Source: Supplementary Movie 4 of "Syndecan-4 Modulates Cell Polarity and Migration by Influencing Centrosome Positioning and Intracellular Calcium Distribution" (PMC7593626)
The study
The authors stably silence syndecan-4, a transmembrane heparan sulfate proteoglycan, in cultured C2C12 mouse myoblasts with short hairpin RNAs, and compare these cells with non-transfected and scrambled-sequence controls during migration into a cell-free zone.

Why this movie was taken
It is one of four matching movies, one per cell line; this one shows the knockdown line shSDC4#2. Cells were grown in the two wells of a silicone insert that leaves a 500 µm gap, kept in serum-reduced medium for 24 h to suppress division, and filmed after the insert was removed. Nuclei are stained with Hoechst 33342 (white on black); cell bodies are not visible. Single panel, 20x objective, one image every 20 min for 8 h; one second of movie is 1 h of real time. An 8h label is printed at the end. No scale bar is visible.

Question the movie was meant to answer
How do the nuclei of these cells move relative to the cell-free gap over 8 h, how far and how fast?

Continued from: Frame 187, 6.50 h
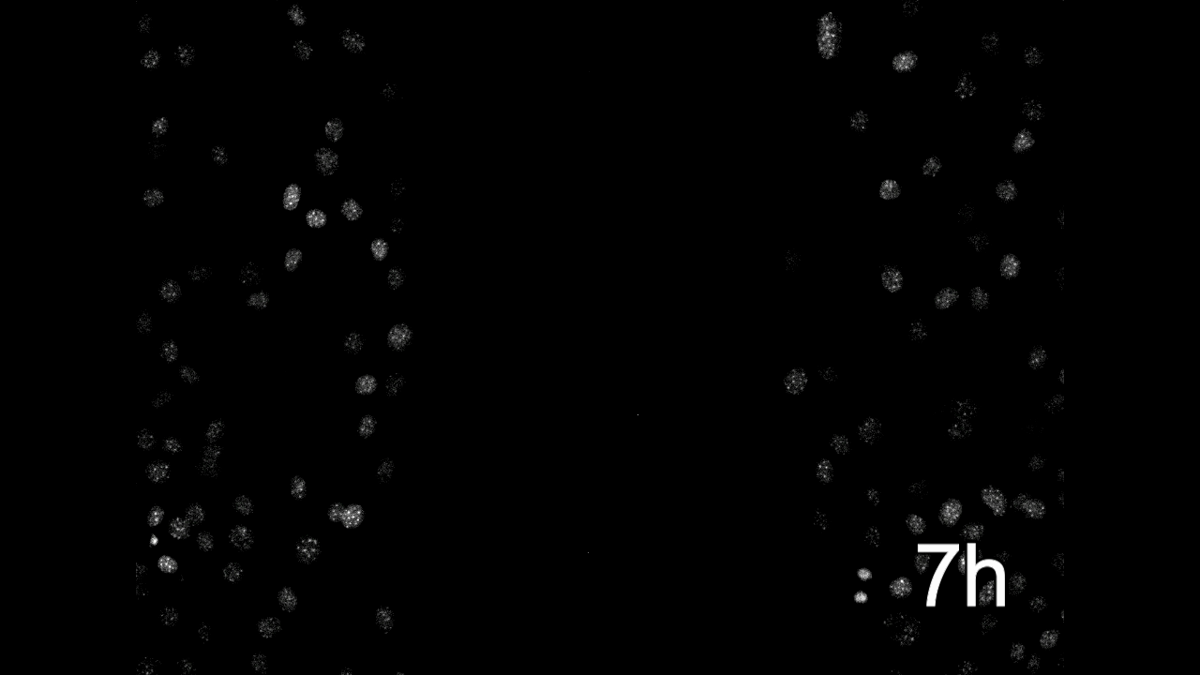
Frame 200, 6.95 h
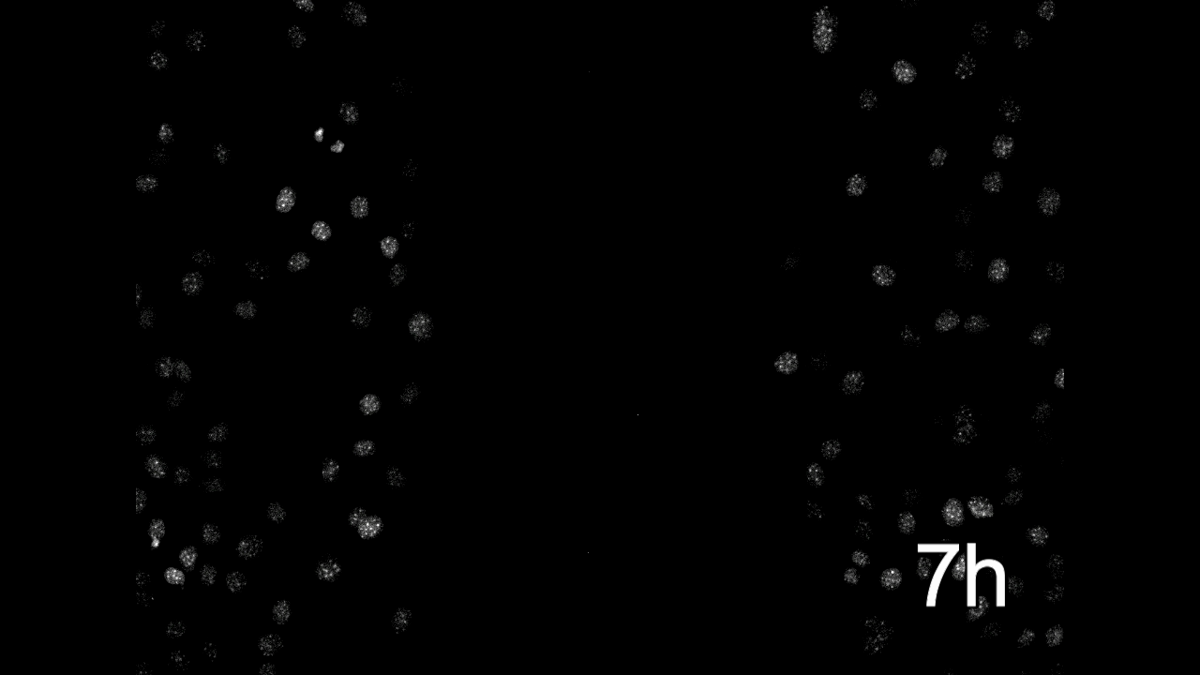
A fifth myoblast probably divides, a few nuclear lengths behind the upper left front. Its large, speckled nucleus condenses into a ragged, intensely stained mass in the first of probably two exposures, then becomes two small bodies about one length apart. This fits spindle assembly followed by anaphase, but the bodies are irregular and unequal, so apoptotic fragmentation remains possible until they decondense. By contrast, the fourth division's daughters near the right front are now small, speckled ovals, confirming normal mitotic exit.

Migration remains individual. The left bank's foremost nucleus gains nearly one length, and another behind the front over one; two neighbours slide mainly along the edge. On the right, one nucleus gains over one length gapward, another travels about two lengths along the front, and the bright leader gains less than half. The compact left-bank body barely shifts, so drift explains little. The leading nuclei close the gap by roughly 7%.

The overlapping left-bank column has separated into distinct nuclei, arguing against fusion there; the long upper-right outline still moves as one unit.

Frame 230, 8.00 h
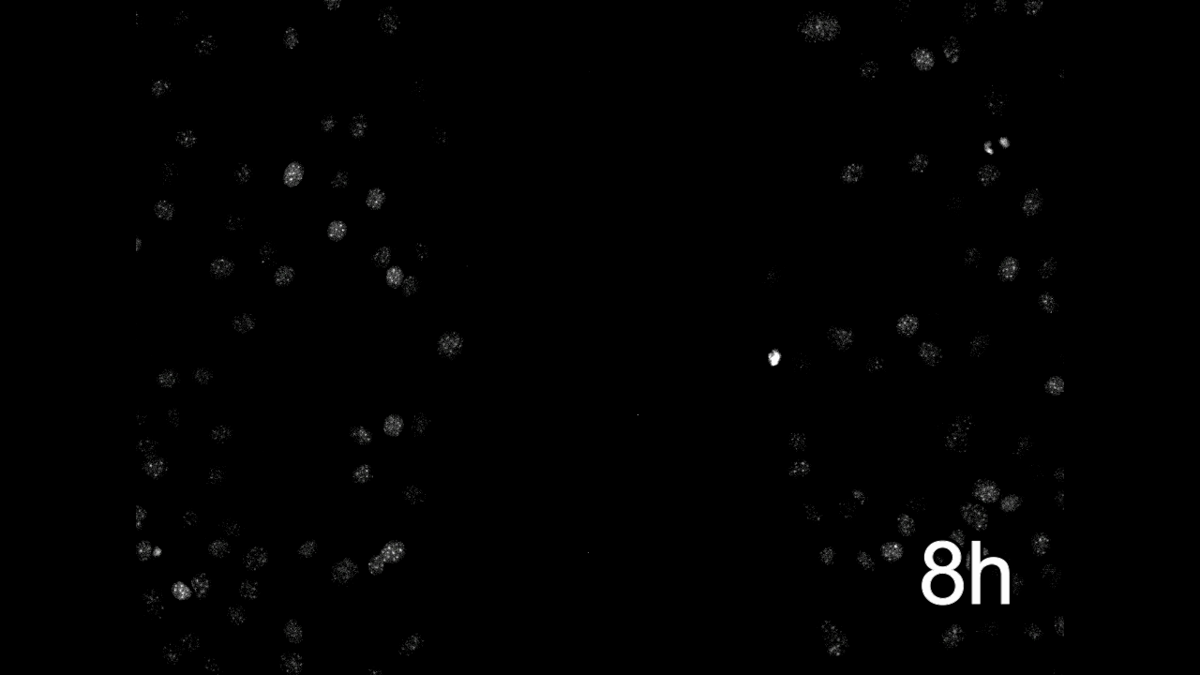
The fifth division, behind the upper left front, is confirmed: its condensed bodies become two small, speckled ovals in the first of probably three exposures, ruling out the apoptotic fragmentation I had left open. A sixth cell, in the upper right bank, condenses into a ragged mass and then splits into two compact bodies, consistent with anaphase. In the last step, the bright right-bank leader collapses almost in place into one intensely stained mass. This is probably mitotic condensation, but pyknosis cannot be excluded without separating daughters.

Migration persists beside these divisions. The left leader gains over one nuclear length, while the right leader gains about two thirds before condensing; a faint nucleus higher on that front advances level with it. The distance between the leading nuclei of the two banks shrinks roughly 11%. One left-bank nucleus travels over two lengths, mainly along the front.

The long upper-right outline swings by about a quarter turn as a unit, which suits tightly adherent neighbours, a binucleate cell or one oversized nucleus and does not prove fusion. After 8 h the centre of the gap holds no nuclei; attributing this to syndecan-4 loss requires the controls.

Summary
Myoblasts enter open space by coordinating protrusion, adhesion and nuclear pulling. In other cells syndecan-4, through PKCα, helps confine Rac1 activity to the leading edge, and its silencing in C2C12 cells slows random migration and reduces directional persistence [PMC7037462]. Here the silenced cells still moved their nuclei gapward from both banks, mostly one by one. Neighbours parted, passed each other or slid along the edge, though some pairs travelled together. At 0 h the gap was free of nuclei. Between the foremost nuclei, separation had fallen by roughly 8% by 2.06 h, 20% by 3.81 h, 28% by 5.45 h and 45% by the end; the population's gapward movement was also slowest in the first two hours. The centre never acquired nuclei. Division continued despite low serum: five divisions were confirmed between about 1.7 and 8 h, a sixth looked like anaphase at the end, and the right leader was condensed. The movie holds 24 exposures, so stillness around the hour labels is display, and the last image is probably about 7.7 h after the first. Stage shifts of up to about a third of a nuclear length exaggerate or hide single steps. Progressive dimming is probably Hoechst bleaching.

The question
Largely answered for this field. Taking the initial distance between the typical nuclear fronts as 500 µm, the large left nucleus that finally leads, which began behind the front, advanced about 165 µm, the eventual bright right leader about 120–140 µm and the right bank's original leader about 65 µm, or roughly 22, 17 and 8 µm/h. The average tracked nucleus gained only about 50 µm gapward, near 6 µm/h, although its typical step was about 6 µm per 20 min, or 18 µm/h. Most crawling was thus spent sideways or backward. Without a scale bar, these are estimates.

The matching movies show what is missing. The distance between the mean positions of the five leading nuclei on each side fell by about 35% here and 39% in the other knockdown line, but by about 78% in non-transfected and 90% in scrambled cells, whose nuclei populated the centre. This fits impaired gap invasion after syndecan-4 loss. It rests on one field per line, with unequal densities and a narrower, less regular initial gap in the scrambled field.

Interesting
First, divisions continued after serum reduction, initially deep in the right bank and later nearer the fronts. Silencing syndecan-4 in C2C12 cells slows entry from G1 into S phase without stopping proliferation [PMC6221024], and some cells may already have passed the restriction point. I am confident of five divisions, but not of the spatial trend. EdU labelling and a cell-cycle reporter in all four lines would test this.

Second, a long outline in the upper right, over twice the area of a typical nucleus, is the same object from 0 to 8 h. It crossed about four to five nuclear lengths gapward, kept its length and turned as a unit more than once. It may be one binucleate or polyploid cell; I am sure it persists, less sure why. A membrane marker and DNA-content measurement would help.

Third, leaders were overtaken by followers in both banks, and a faint upper-right nucleus also drew level with the bright right leader. Leadership may depend on changing protrusion and adhesion; I am fairly sure of the handover, not its cause. Live Rac1 and adhesion reporters with nuclear tracking could test it.

